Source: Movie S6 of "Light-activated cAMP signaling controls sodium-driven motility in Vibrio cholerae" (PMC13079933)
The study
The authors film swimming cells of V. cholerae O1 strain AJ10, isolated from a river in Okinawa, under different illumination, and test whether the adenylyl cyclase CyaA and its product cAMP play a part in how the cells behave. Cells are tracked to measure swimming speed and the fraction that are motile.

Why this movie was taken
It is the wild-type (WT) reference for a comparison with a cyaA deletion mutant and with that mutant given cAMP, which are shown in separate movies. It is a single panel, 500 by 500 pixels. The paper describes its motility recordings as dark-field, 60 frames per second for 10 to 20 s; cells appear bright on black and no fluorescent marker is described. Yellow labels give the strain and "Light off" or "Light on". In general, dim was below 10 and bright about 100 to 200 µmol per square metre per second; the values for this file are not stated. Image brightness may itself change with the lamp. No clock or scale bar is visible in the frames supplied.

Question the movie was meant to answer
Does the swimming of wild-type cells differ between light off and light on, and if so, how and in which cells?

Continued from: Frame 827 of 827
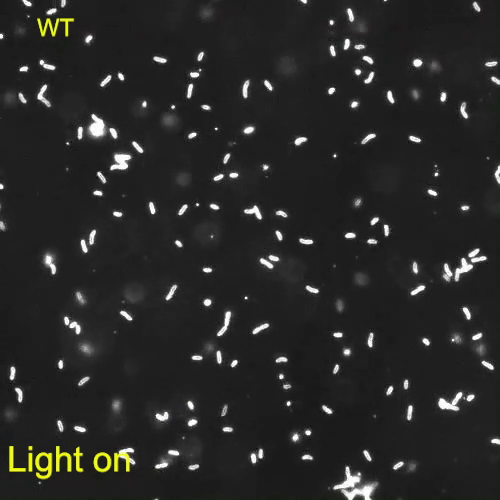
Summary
Vibrio cholerae normally swims with one sheathed polar flagellum, turned in other work by a sodium-driven motor. CyaA makes cAMP, which acts through CRP on motility and biofilm genes. Times assume real-time playback at 60 frames per second. From 0 to about 2.4 s, labelled dark, most wild-type rods and a few clusters hold their places near one plane while a minority swims in arcs and circles at about 24 body lengths per second. Brightness then ramps and briefly hides the population; swimmers are still moving when the label changes at about 2.9 s. From about 4.2 to 6 s many swimmers are faster, with a median near 30 lengths per second over frames 251 to 397. From 6.6 s to the end at 13.8 s the median is about 25 to 26. Swimmers keep visiting held cells, several held rods pivot, and cluster cores persist.

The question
The movie answers partly. Light does not arrest swimming. Tracking suggests a temporary rise in speed of about a fifth, in cells already swimming, beginning about a second after the label. It is modest evidence: track pieces are not independent, few swimmers are in focus, and true exposure may start before the label. The same tracking finds a speed rise of about one half in the paper's other wild-type movie (Movie S1), and none in the cyaA mutant, whose cells creep in both conditions (Movie S7). Held cells are not visibly recruited: about 90 of 105 bright bodies in the dark are still in place in early light and about 80 at the end. The number of swimmers tracked per frame does not rise, although fast paths break more easily. Whether cAMP is the cause, and how fast it could act, cannot be told here.

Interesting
First, some non-travelling cells have running motors. One rod reaches a held neighbour in the dark (around frames 41 to 65), stays, turns slowly clockwise, then turns about 250 degrees counterclockwise in a second in light. A short cell spins clockwise at over two turns per second (frames 437 to 471) before moving off. I am fairly confident of motor drive in the spinner; slower pivots could be Brownian. A motor-dead mutant would test this, and show whether "motile fraction" misses working motors.

Second, most contacts are brief: a T-shaped pair lasted about a second, and a curved rod was touched for 0.15 to 0.4 s at a time. Swimmers may probe surfaces and neighbours without committing. Three-dimensional tracking and mutants lacking MSHA pili could distinguish adhesion from overlap.

Third, swimmers' paths become less straight late in the movie: net displacement over a third of a second falls from about 70% of path length in the dark to about 50% from frame 399 on, and one cell near the end shuttles back and forth over two body lengths. More frequent reversals, stronger surface contact or swapped identities could each explain this. Confidence is low; a matched recording left in the dark, with labelled flagella, would separate them.

